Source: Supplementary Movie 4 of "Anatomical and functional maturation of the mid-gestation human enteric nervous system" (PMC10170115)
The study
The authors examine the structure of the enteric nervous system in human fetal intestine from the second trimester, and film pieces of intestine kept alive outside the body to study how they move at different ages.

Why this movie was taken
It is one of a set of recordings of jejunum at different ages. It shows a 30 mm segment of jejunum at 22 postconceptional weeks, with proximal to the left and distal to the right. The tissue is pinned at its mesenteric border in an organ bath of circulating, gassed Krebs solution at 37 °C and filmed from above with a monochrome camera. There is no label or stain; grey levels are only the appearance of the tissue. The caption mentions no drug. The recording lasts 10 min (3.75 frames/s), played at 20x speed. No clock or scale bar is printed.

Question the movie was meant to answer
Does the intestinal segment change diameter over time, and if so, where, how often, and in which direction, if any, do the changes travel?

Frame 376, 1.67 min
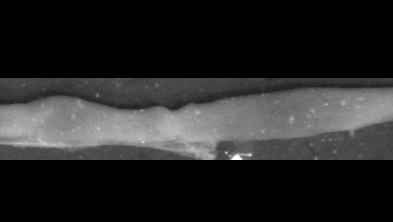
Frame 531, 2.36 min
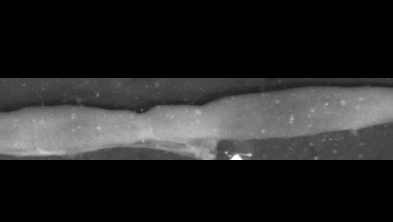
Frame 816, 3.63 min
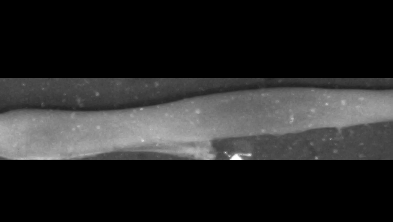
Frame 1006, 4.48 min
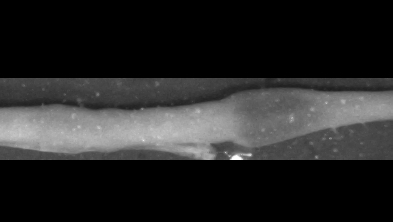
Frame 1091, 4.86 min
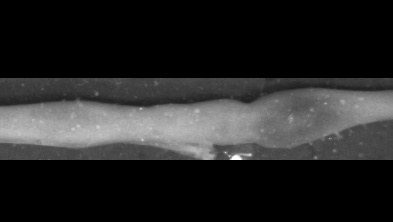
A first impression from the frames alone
The contraction envelope reverses direction between bouts while the small rings keep running distally. Seen: in bout 1 the strongest notch steps proximally (about 15, 13, then 11 mm; double notch at 1.43 min, new site at 2.00-2.36 min), while paling within each pulse spreads distally. In the two later bouts the rings also run distally, but their leading edge advances distally too. Inference: the direction of the fast wave and the direction in which muscle is recruited may be set separately, for example by a frequency gradient in Cajal cells or muscle for the rings and by neural or stretch-set excitability for the envelope. The proximal steps of about 2 mm are also shorter than the roughly 4 mm ring spacing seen later, so bout 1 may be a different mode. A net direction read from the envelope alone would give opposite answers in one specimen.

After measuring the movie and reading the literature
Gut contraction zone grows upstream, rings run downstream
In one of three bouts filmed in one 22-week fetal gut, contractions began at four sites each nearer the stomach end than the last, while the rings in the main active stretch still ran toward the far end.

First, what could not be tested. No drug or electrical recording exists for this specimen, so cause is open. Clear repeats in other movies: 0 of 5.

A gut contraction has two directions: that of each ring, and that of the zone in which rings appear. In 1 of 3 bouts in this 22-week jejunum they part company.

Bout 1 begins at 15.9 mm (0.92 min), then 14.8 (1.30), 13.2 (1.39) and 10.8 mm (1.87): upstream recruitment at about 5 mm/min, visible as puckers. A weak stationary ridge near 12 mm from 1.0 min may break this order. At 13-16.6 mm all 7 measurable rings run downstream, as a train of 8.1 s at about 0.53 mm/s; at 11 mm only 3 of 5 do. Brightness over the whole early bout did not settle ring direction.

Three parts of the original finding fail. The zone does not travel upstream: its distal edge stays active near 16 mm until 2.8 min, so it grows. Bout 1 is not a different mode: ring spacing is 4.3 mm against 3.6-4.4 in bout 3. And the segment did not reverse as a whole: a band at 0-5 mm crept downstream. Later zones advance downstream by eye, though automated fits were weak.

My preferred reading, inferred, is one distal rhythm made visible progressively further upstream. A train fitted to the middle sites predicts the first and last within an eighth of a cycle. Against it, the 11 mm site loses phase after 2.1 min and has a 13-14 s spectral period. A pacemaker hopping upstream remains a serious rival, and the pin may set where the bout begins. Movie 1, at 14 weeks, shows a similar border creep in 1 of 3 tracked zones, but rings in the newly recruited part were not measured, so it does not exclude a neural gate.

The paper says 21-22 week contractions propagate exclusively distally. Its 22-week maps show distal zones; I could not find bout 1 there. Most rings here agree with the statement; recruitment in bout 1 does not. Late in bout 2, 3 of 8 rings slope proximally, but the ridge test is not significant.

The nearest paper I opened shows nerves clustering myogenic contractions in adult mouse intestine (PMC7817771); rat colonic ripples can oppose larger events (PMC3618275). What is left as new is a single human fetal bout. More specimens, with ring and zone velocities measured separately before and after tetrodotoxin, are needed.

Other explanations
1. Pacemaker focus hopping upstream and emitting distal rings, as moving ripple sources would (inferred; ripple zones of both directions seen in Movie 1). For: 11 mm site out of phase after 2.1 min, different spectral period, some proximal rings. Against: initial phase agreement. About 30%.
2. Ascending enteric excitation oral to a distended stretch. For: direction, wide segment just distal. Against: nothing measured; no drug test. About 10%, overlaps with the cause of the gate.
3. Pin and mesentery at about 17-18 mm. For: bout 1 starts 2-3 mm away and its distal edge stays fixed. Against: later sites are 5-7 mm away; rings pass the pin in later bouts. Contributor, not excluded.
4. Chance order of unrelated local rings: 1 in 24 for four ordered sites, weaker if the 12 mm ridge is real; phase data argue against. About 10%.
5. Imaging artefact: unlikely; spatial high-pass removes whole-body movement, paling accompanies notches, and bright saturation comes after 7.4 min.

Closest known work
Nearest, PMC7817771 (passages read): adult mouse small intestine; nerves cluster myogenic contractions, tetrodotoxin removes clusters and leaves contractions. Same: rings and envelope separately controlled. Differs: adult, perfused; no upstream cluster growth with distal rings in the passages read. Left as new: one human fetal bout with that pairing.
PMC4740389 (passages read): coupled-oscillator model; waves reverse or spread in a V when coupling is weak. Differs: phase only, no amplitude gate.
PMC3618275 (passages read): rat colon; ripples go either way, most often retrograde after antegrade long-distance contractions. Differs: adult colon, opposite pairing.
PMC5319669 (passages read): chick embryo waves run both ways from nucleation sites. Differs: no zone-versus-ring comparison in passages read.
Roberts 2007/2010 (neonatal and fetal mouse) known only through the reviewer file; not opened.

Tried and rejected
Neighbour cross-correlation with +/-8.5 s lags: lags wrap by one period in bout 1; replaced by slant stack and ridge fit. Automated onset regression for bouts 2-3: contaminated by poor edge detection at 16-24 mm. Proximal rings in the bout-2 tail: suggestive only. Movie 9 upstream growth: neighbouring bulges interfere. 'Different mode' for bout 1: rejected. Using Movie 1 to say nerves are not required: withdrawn, because rings in its newly recruited part were not measured. Literature search at a check returned only irrelevant papers.

